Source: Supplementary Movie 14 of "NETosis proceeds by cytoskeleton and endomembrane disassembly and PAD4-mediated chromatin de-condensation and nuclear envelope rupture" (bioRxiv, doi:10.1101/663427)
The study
The authors film mouse and human blood neutrophils and neutrophil-like differentiated HL-60 (dHL-60) cells, stimulated to release their DNA as NETs (NETosis), to follow organelles, cytoskeleton and membranes.

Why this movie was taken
It is part of the tests of the plasma membrane as a barrier. dHL-60 cells are stimulated with 4 µM ionomycin in medium containing a soluble, membrane-impermeant fluorescent marker. Left: DIC. Right: spinning-disk confocal fluorescence of the marker in greyscale, brighter meaning more marker. Top row: calcein (622 Da). Bottom row: Alexa Fluor 647 10 kDa dextran, another cell. The clocks, in min, are zeroed for each cell on an early membrane event, not on ionomycin addition. Both start at -4; the last frame reads 64 (top) and 95 (bottom). The caption says one image every two min at Z = +3 µm, but the frames are labelled Z = 0 µm, and the frame count suggests about 1 min per frame in the bottom row. Scale bars 5 µm.

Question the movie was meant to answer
Does the distribution of each marker between medium and cell change after stimulation, and if so, when?

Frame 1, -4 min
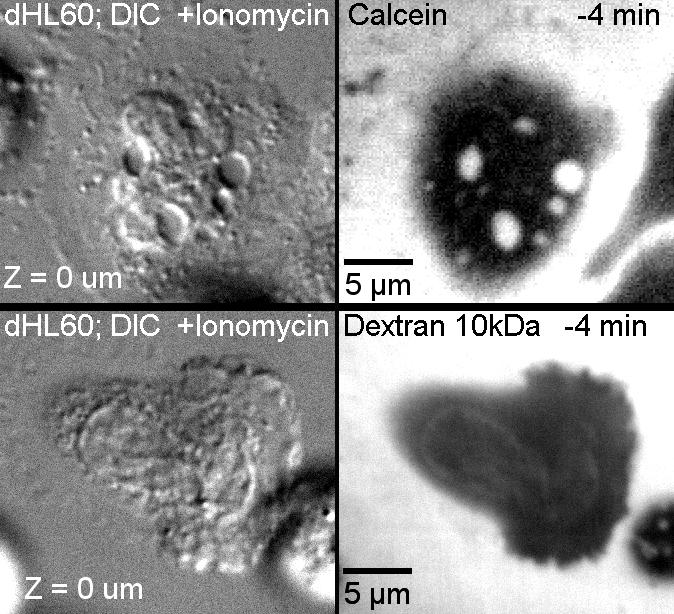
The plasma membrane is still acting as a barrier in both neutrophil-like cells: calcein (622 Da) and 10 kDa dextran fill the medium, while each cell body stands out as a dark, marker-poor shape. A neutrophil normally maintains this separation with an intact lipid bilayer supported by cortical actin, around a cytoplasm packed with granules and a lobed nucleus. Ionomycin carries calcium into the cell; in other work this activates PAD4, which citrullinates histones and helps chromatin decondense, before the nuclear envelope and finally the plasma membrane open to release DNA. Two marker sizes test whether the membrane fails all at once or first lets only small molecules through.

The calcein cell holds several marker-filled compartments that match smooth, round vacuoles in DIC. They probably formed by macropinocytosis, or remain connected to the medium, so they do not indicate cytosolic leakage. The dextran cell is spread, with a scalloped, probably actin-supported margin, and DIC outlines what look like nuclear lobes. Its interior is grey rather than black, with faint rims around those lobes; out-of-focus medium signal, autofluorescence or slight early entry could explain this, so the change over time matters more. Neither cell shows DNA release, although DNA is not labelled here.

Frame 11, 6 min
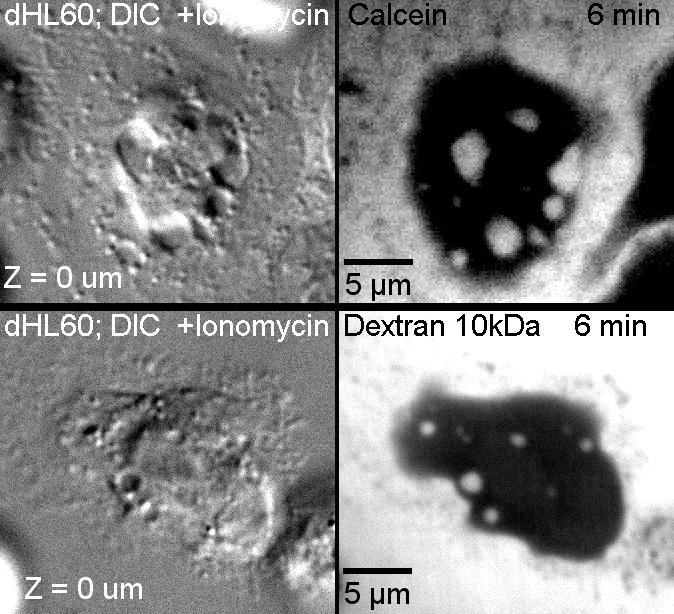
The dextran cell pulls in and rounds up, mostly between -1 and 1 min, losing its scalloped margin and about a quarter of its marker-free footprint (roughly 190 µm² at -2 min, 142 µm² at 2 min) while it gains dextran-filled vacuoles, some of which persist near its edge. This probably reflects calcium-driven breakdown of cortical actin, with membrane folding inward as the cell loses area. Small marker-excluding bodies multiply around it from 0-1 min and are plentiful by 4 min, with matching bumps in DIC where the spread margin had been. They are probably shed microvesicles, as other ionomycin-treated dHL-60 cells in this study release, or retraction remnants. The cytoplasm darkens rather than fills, so the earlier grey interior was probably medium signal around a thin cell, not early leakage.

The calcein cell still excludes the small marker while some vacuoles enlarge. At 6 min medium and vacuoles dim together, an illumination or display change rather than calcein loss. DIC shows its internal structures rearranging, perhaps as the nucleus rounds.

The dextran cell's rounded neighbour fails: within the single minute from 5 to 6 min its dark interior becomes nearly as dextran-rich as the medium, while DIC still shows a cell body there. This suggests abrupt membrane rupture.

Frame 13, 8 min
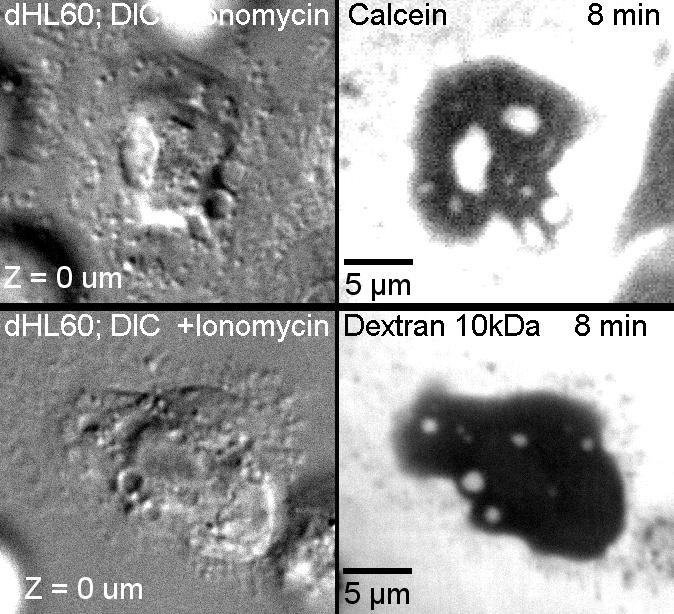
The calcein cell is losing membrane-bound area along the margin where its vacuoles cluster. By 7 min two large peripheral vacuoles have become bays continuous with the medium, and the cell edge retracts around them, leaving thin-walled vacuoles hanging from the rim by 8 min. A faint marker-excluding patch lies just outside the opened vacuole at 7 min and is almost gone at 8 min, probably a shed vesicle or cytoplasmic fragment, though a shift in focus could contribute. Calcium-weakened cortical actin would let such thin membrane walls fuse or tear and reseal. The largest inner vacuole keeps enlarging.

This opening does not breach the cytosol, which stays far darker than the medium. Its greying at 8 min is shared by the neighbouring cells while the medium saturates, so brighter illumination or display explains it better than calcein entry.

The dextran cell barely changes: its cytoplasm stays dark and its vacuoles persist, so its barrier still holds. Its failed neighbour stays dextran-filled, consistent with lasting rupture.

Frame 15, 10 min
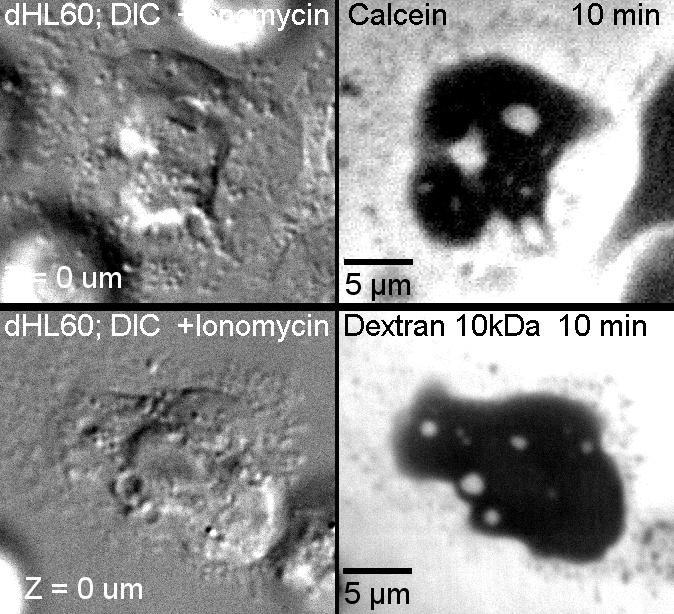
The calcein cell keeps giving up vacuoles at its surface while its cytosol stays sealed. One round vacuole hanging from the margin is gone from both DIC and calcein by 9 min, leaving a smoother edge, so its thin wall probably burst or pinched off; its smaller neighbour is still attached at 10 min. The largest inner vacuole now reverses its earlier growth: it narrows at 9 min and shrinks sharply by 10 min, as a paler strip appears between it and the nearest, slightly indented cell margin. It may be opening to the medium and emptying through a narrow channel, though thinning cytoplasm or a focus shift could look similar.

The cytosol greys further at 9 min and is dark again at 10 min, in step with neighbouring cells, which confirms a brightness change rather than calcein entry.

The dextran cell is essentially unchanged, its cytoplasm still excluding dextran and its vacuoles stable, so vacuole remodelling proceeds at different paces in the two cells without visible loss of the barrier in either.

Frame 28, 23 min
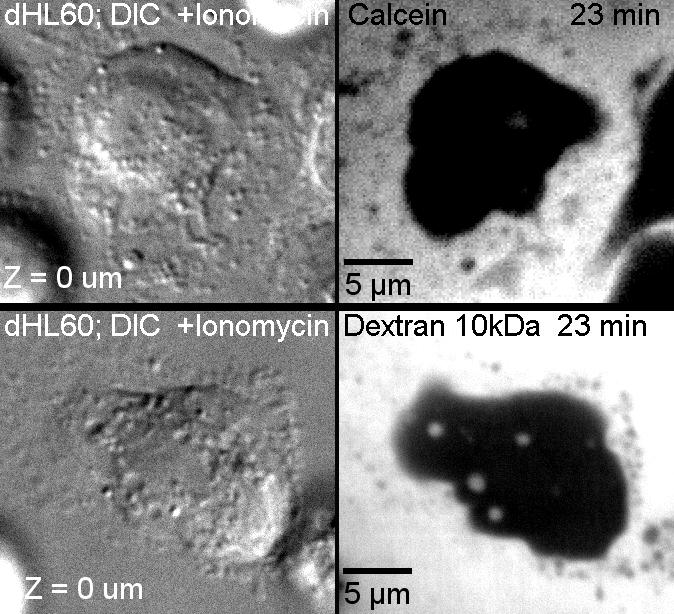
The calcein cell clears most of its vacuoles while its cytosol stays sealed. The largest one collapses between 13 and 14 min, leaving a small, dim, angular remnant joined to the nearest margin by a faint strip, and that indentation later smooths out. This fits emptying through a narrow channel, but does not prove it. The last hanging vacuole is also lost by about 16 min. The remaining inner vacuole keeps its size and brightness until about 18 min, then shrinks and loses contrast with the medium, to little more than half by 22 min. It looks almost gone at 23 min partly because the whole view is dimmer. It is probably shrinking, fusing with the surface or leaving the focal plane. The cytosol never fills with calcein.

The dextran cell keeps most of its vacuoles, though several shrink or dim, and still excludes dextran. Its marker-free footprint widens by several per cent, perhaps through slow swelling or respreading. The marker-excluding bodies along one margin become darker and sharper but not clearly more numerous, so most shedding probably belongs to the early retraction. In DIC, its curved, lobe-like nuclear boundary softens by 23 min, perhaps as the nucleus rounds and chromatin decondenses, though focus could contribute. Both barriers therefore outlast extensive membrane remodelling.

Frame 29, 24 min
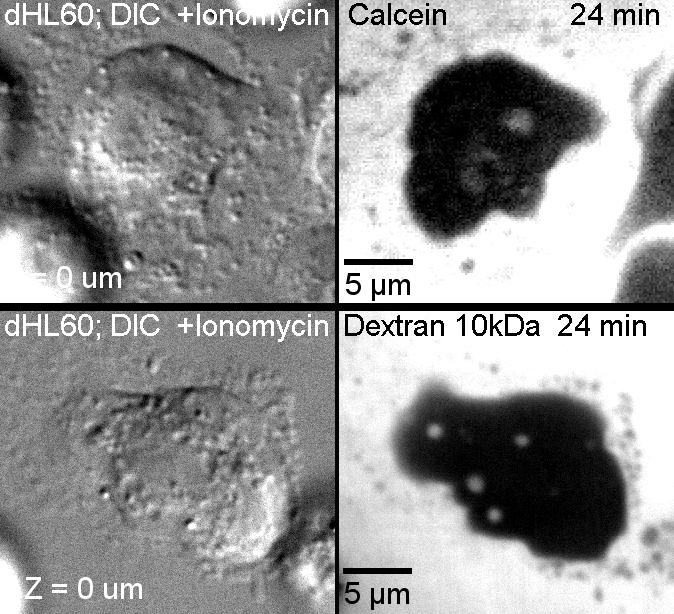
Neither cell's cytosol shows net marker entry in this minute, so both plasma membranes still hold. The calcein cell's interior looks greyer at 24 min, but the neighbouring cells grey at least as much and the medium saturates. That is the brightness change seen before, not leakage.

The brighter view shows that the calcein cell is not cleared of internal compartments. The inner vacuole persists as a small body, holding calcein at somewhat under half the medium's apparent level. Fainter patches also emerge deeper in the cytoplasm. They may be collapsed vacuole remnants or small endosomes still holding calcein, although out-of-focus signal or autofluorescence could contribute. They remain discrete, which argues against calcein spreading through the cytosol.

The dextran cell keeps its four clear vacuoles, its outline and its surrounding marker-excluding bodies, so its membrane remodelling has slowed to a near standstill.

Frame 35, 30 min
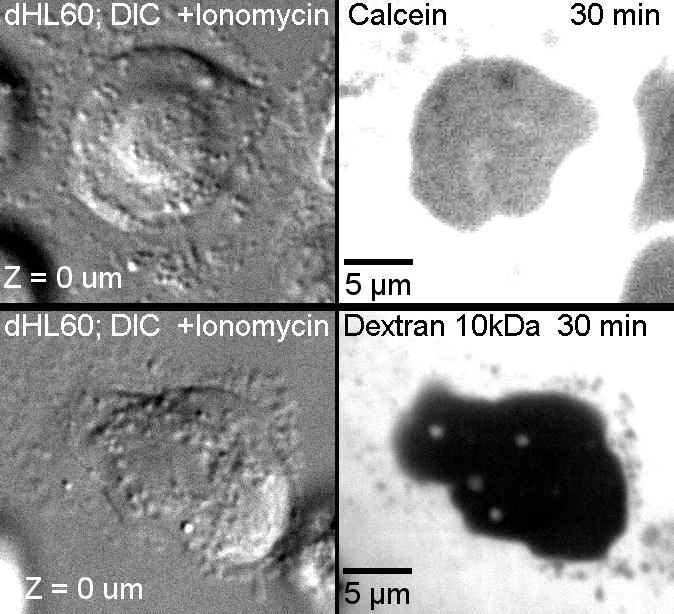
The calcein cell's plasma membrane begins to leak between about 26 and 27 min, letting the small marker into the cytosol. The cell was clearly darker than both sealed neighbours at 24 and 26 min; it nearly draws level at 27, passes them by 28 and stands well above them by 30 min, so the brightening of the whole view at 30 min cannot explain the change. A small body near one margin now stands out as darker than the cytosol, probably an organelle that still excludes calcein, while the remaining vacuoles lose contrast as marker spreads around them. The rise over several minutes, with medium still much brighter, suggests small or few pores rather than rupture. DIC shows the contents settling into a rounder, smoother-edged central body whose relief strengthens from 26 to 30 min, probably nuclear rounding, though focus could contribute.

The dextran cell still excludes its marker; one vacuole dims. This is compatible with size-selective permeability, but separate cells with separately zeroed clocks cannot yet prove it.

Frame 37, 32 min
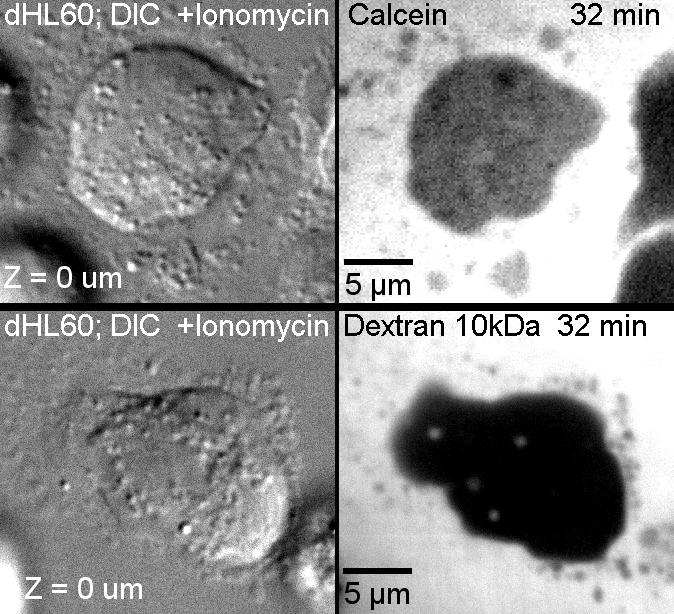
The calcein cell is confirmed as permeable: as overall brightness drops at 31 min, both neighbours turn nearly black again while this cell stays clearly greyer. Calcein is still well below the medium level and changes little to 32 min, so entry remains slow, through limited openings rather than rupture. Marker spreads through the whole interior without outlining a nucleus, and the small marker-excluding body persists.

The cell interior then reorganises abruptly. Between 31 and 32 min the raised, rounded central body disappears from DIC, leaving an evenly granular interior inside a sharp, smooth cell outline. The nucleus has probably lost its boundary and let decondensed chromatin spread into the cytosol, as happens before DNA release in other work. Swelling and dilution of the cytosol, or a focus shift, could also flatten the contrast; DNA is unlabelled.

The dextran cell still excludes its marker and keeps its vacuoles.

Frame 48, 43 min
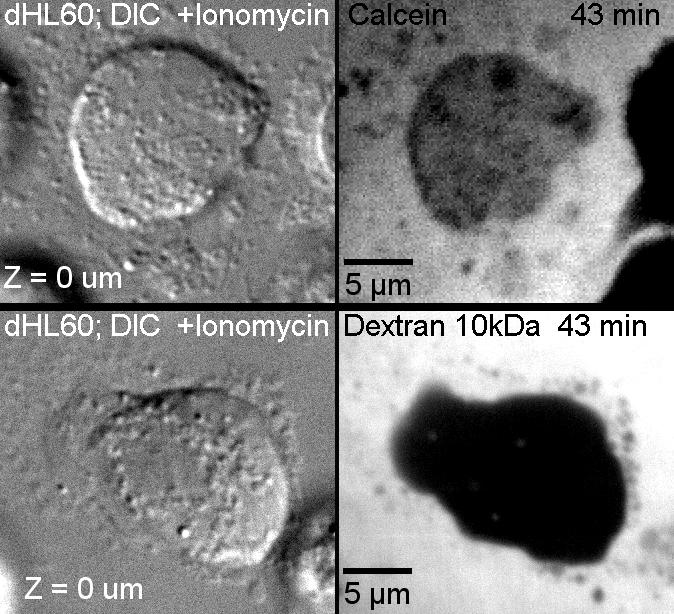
The calcein cell keeps filling with the small marker, still gradually and without rupture. Taking the sealed neighbours as zero, its cytosol passes roughly half the medium level by about 36 min and reaches about two-thirds by 41 min. It looks darker than that at 43 min only because overall brightness drops.

As calcein spreads, marker-poor patches stand out at the cell's pointed end and elsewhere near its margin, beside the persistent dark body. DIC shows granular material at the pointed end, so these are probably granule or organelle clusters whose own membranes still hold, perhaps pushed outward by expanding chromatin. DIC contrast fades along the margin between that end and the base from about 39 min. The membrane there may be thinning or swelling, but the edge is still distinct in calcein, and DIC contrast is weak wherever an edge turns to that angle.

The dextran cell still excludes its marker. Its vacuoles dim while the medium stays bright, suggesting shrinkage, focus change or bleaching in sealed compartments. Its outline smooths and its marker-free footprint grows by a few per cent. The longer, rounded arc that appears in DIC follows the edge of the dextran-free area, so it is the cell margin, perhaps rounding through slow swelling.

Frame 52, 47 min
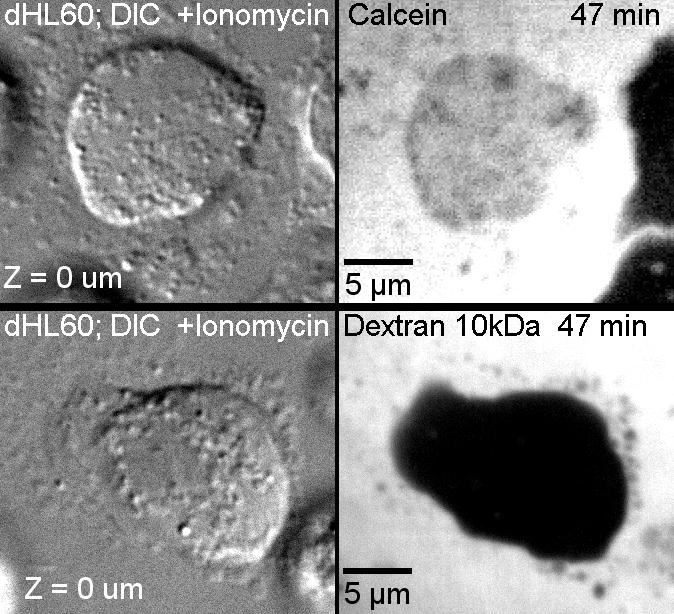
The calcein cell is still slowly filling. Measured against the sealed neighbours, its cytosol rises from about two-thirds of the medium level at 41 min to about three-quarters at 47 min. The paler look at 47 min is mostly a brightness change, since the medium nearly saturates in the same frame, and the dark 46 min frame hides the gain. The neighbours stay nearly black throughout, so their membranes still hold; one also reshapes its edge slightly. Entry is slowing as the difference from the medium shrinks, as expected for diffusion through limited openings; swollen chromatin, proteins and closed organelles also take up volume. The marker-poor patches keep their places, so those organelles probably still have intact membranes, and DIC shows no further collapse or visible DNA release.

The dextran cell still excludes its marker. Its last small vacuoles fade almost to nothing without brightening the cytosol, which fits shrinkage, bleaching or drift out of focus rather than detectable leakage into the cell.

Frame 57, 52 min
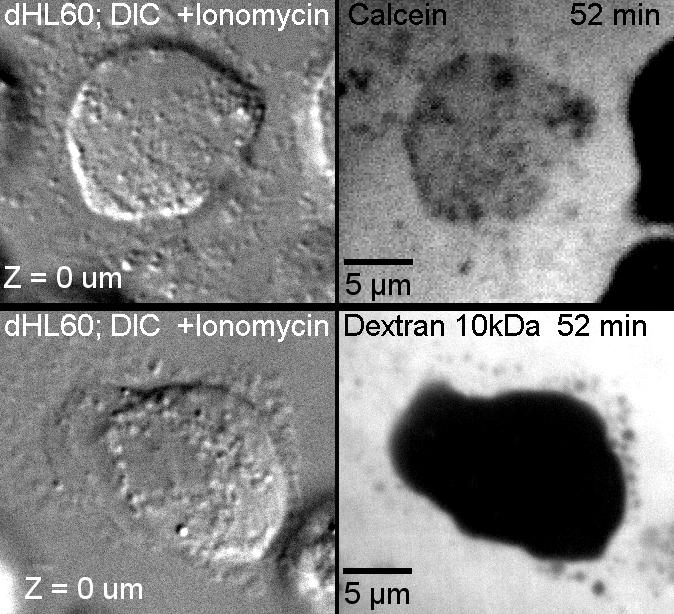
The calcein cell remains permeable and goes on filling slowly: with the sealed neighbours as zero, its cytosol is at about three-quarters of the nearby medium around 48-50 min. It looks lower at 52 min only because that frame is dimmed until the neighbours are fully black, and the much paler interior at 51 min was likewise a brightness change, not a burst of entry. Organelle clusters at the pointed end and along the base stay darker than the cytosol, so their own membranes probably hold while the plasma membrane leaks. DIC shows no clear further collapse or DNA release.

The intact neighbour smooths and draws back its facing edge while staying sealed, so it is changing shape, probably through cortical remodelling, without detectable leakage.

The dextran cell is essentially unchanged and still excludes its marker, with its smooth margin and granules in place.

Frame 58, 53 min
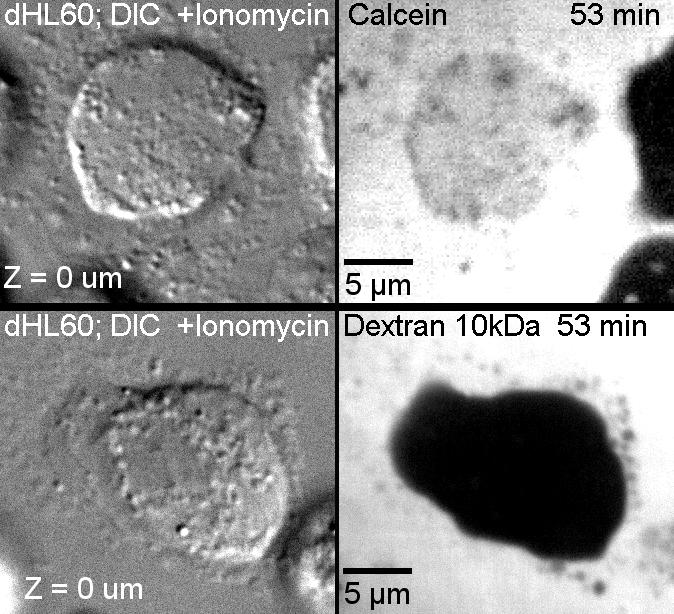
Neither cell's barrier visibly changes in this minute. The calcein cell stays permeable: its interior turns much paler at 53 min, but the medium saturates nearby in the same frame, so this is the recurring brightness change rather than a burst of entry. With the neighbours as zero, its cytosol is now at about four-fifths of the medium level, a little above 47 min. The organelle clusters at the pointed end and along the base pale in step yet keep their shapes and places; the cluster at the pointed end holds about half the medium level, so it excludes calcein only in part, or is blurred with filled cytosol around it. DIC shows the same granular interior and outline, with no sign of rupture or DNA release.

The brighter view also shows the few discrete calcein spots inside the lower neighbour's otherwise dark cytosol, already visible at 47 min. They are probably endosomes or small vacuoles that took up medium, and their staying discrete fits a plasma membrane that is still sealed.

The dextran cell keeps its outline, granules and surrounding marker-excluding bodies, and its cytosol still excludes the 10 kDa marker.

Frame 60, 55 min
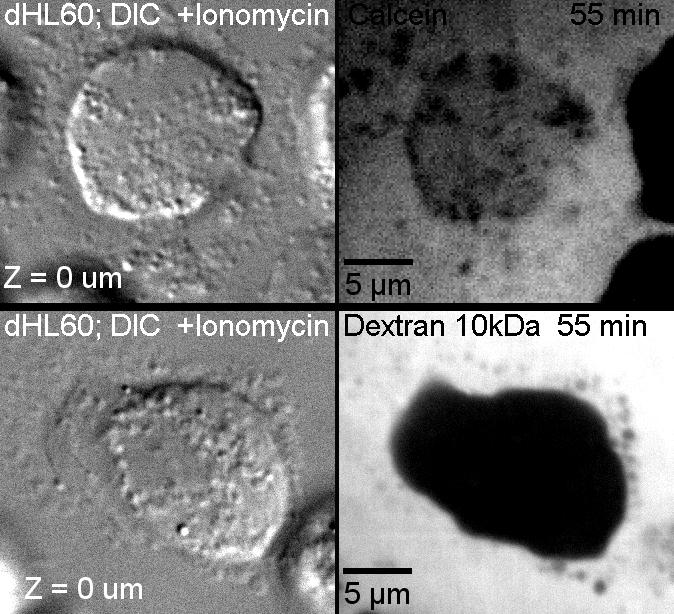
The calcein cell remains permeable and its filling is barely advancing: at 54 min its cytosol is at about four-fifths of the medium level, as at 53 min. Its darker look at 55 min is a drop in overall brightness that turns everything dim fully black, so the organelle clusters at the pointed end, near the upper margin and along the base only appear as dark as the sealed neighbours. They do stay darker than the cytosol around them, so closed membranes or tightly packed contents probably still keep out part of even this 622 Da marker long after the plasma membrane began to leak. DIC shows the pointed end slightly smoother, perhaps from organelles settling, but no rupture or visible DNA release.

The dextran cell still excludes its marker, and its outline is unchanged. In DIC, a faint arc on its granule-free side coincides with the edge of the dextran-free area, so it is the cell margin around granule-poor cytoplasm.

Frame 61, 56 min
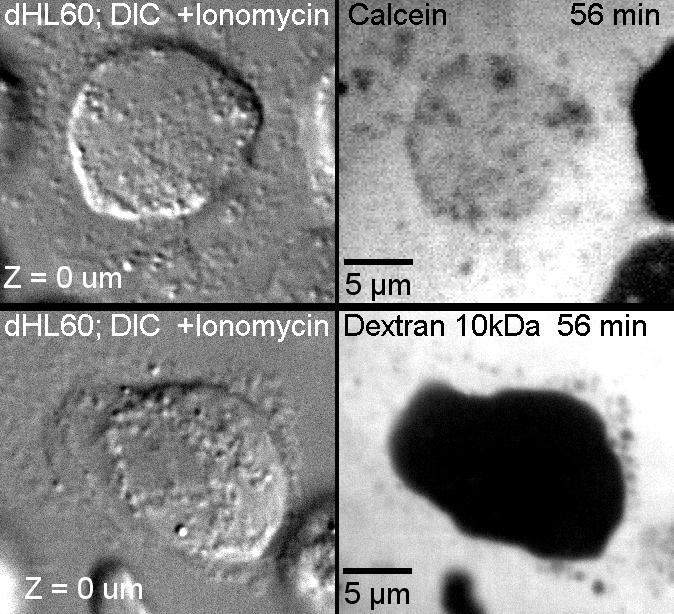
Neither filmed cell's barrier clearly changes in this minute. The calcein cell stays permeable at about four-fifths of the medium level: its interior brightens sharply, but the medium rises with it, so this is again a brightness change rather than a burst of entry. DIC shows the same granular contents and outline, with no rupture or visible DNA release. Its lower neighbour, however, is now faintly greyer than the other neighbour, whereas both were black at 55 min, perhaps the first trace of entry into that cell.

The organelle clusters keep their places and are clearly paler than the sealed neighbour, so exclusion there is partial. Small closed organelles mixed with calcein-filled cytosol, or blurred with signal from above and below, would look this way.

The dextran cell still excludes its marker, and its far corner rounds slightly. Below it, a blunt, dextran-excluding body several micrometres long enters the field, with matching relief in DIC. It is probably a protrusion from another cell with a sealed membrane, although a drifting cell or fragment is possible.

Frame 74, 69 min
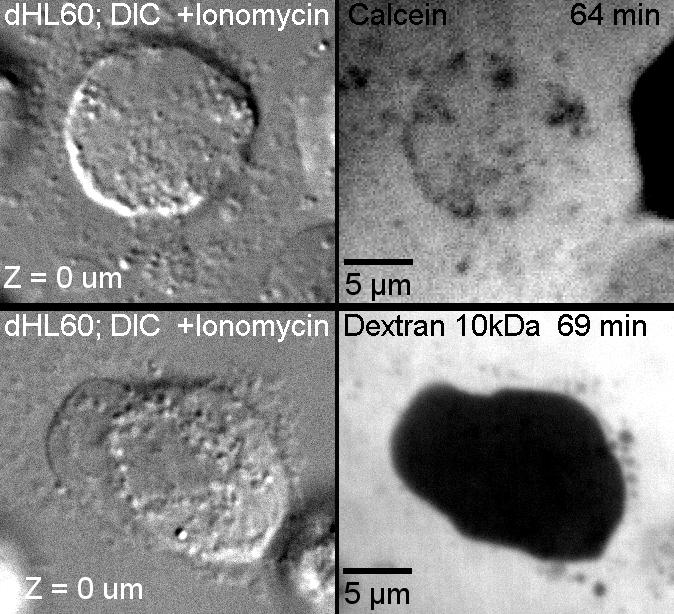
The lower neighbour of the calcein cell now loses its barrier. Its cytosol is at most faintly grey at 56 min, reaches about a fifth of the adjacent medium at 58, half at 59 and three-quarters by 61-64, while the other neighbour stays black, so this is real entry rather than a brightness change. It fills within about four minutes, where the filmed cell needed about twenty to reach three-quarters, so it probably opens more or larger holes. A smooth, low-relief body remains in DIC, so the cell has not disintegrated.

The calcein cell creeps further, from about four-fifths to nearly nine-tenths of the medium level. Its outline rounds while organelle clusters still partly exclude calcein. Its clock ends at 64 min, and the last frame simply holds.

The dextran cell still excludes nearly all its marker at 69 min. Its interior lifts just off black from 68 min without any brightening of the medium beyond earlier levels, which may be the first trace of entry. Its granule-free side becomes a sharper, smoother arc in DIC while its footprint stays the same, so cortical detachment or a smoothing membrane is likelier than further swelling. The body below it is gone by 58 min, so it was a brief protrusion or something passing through.

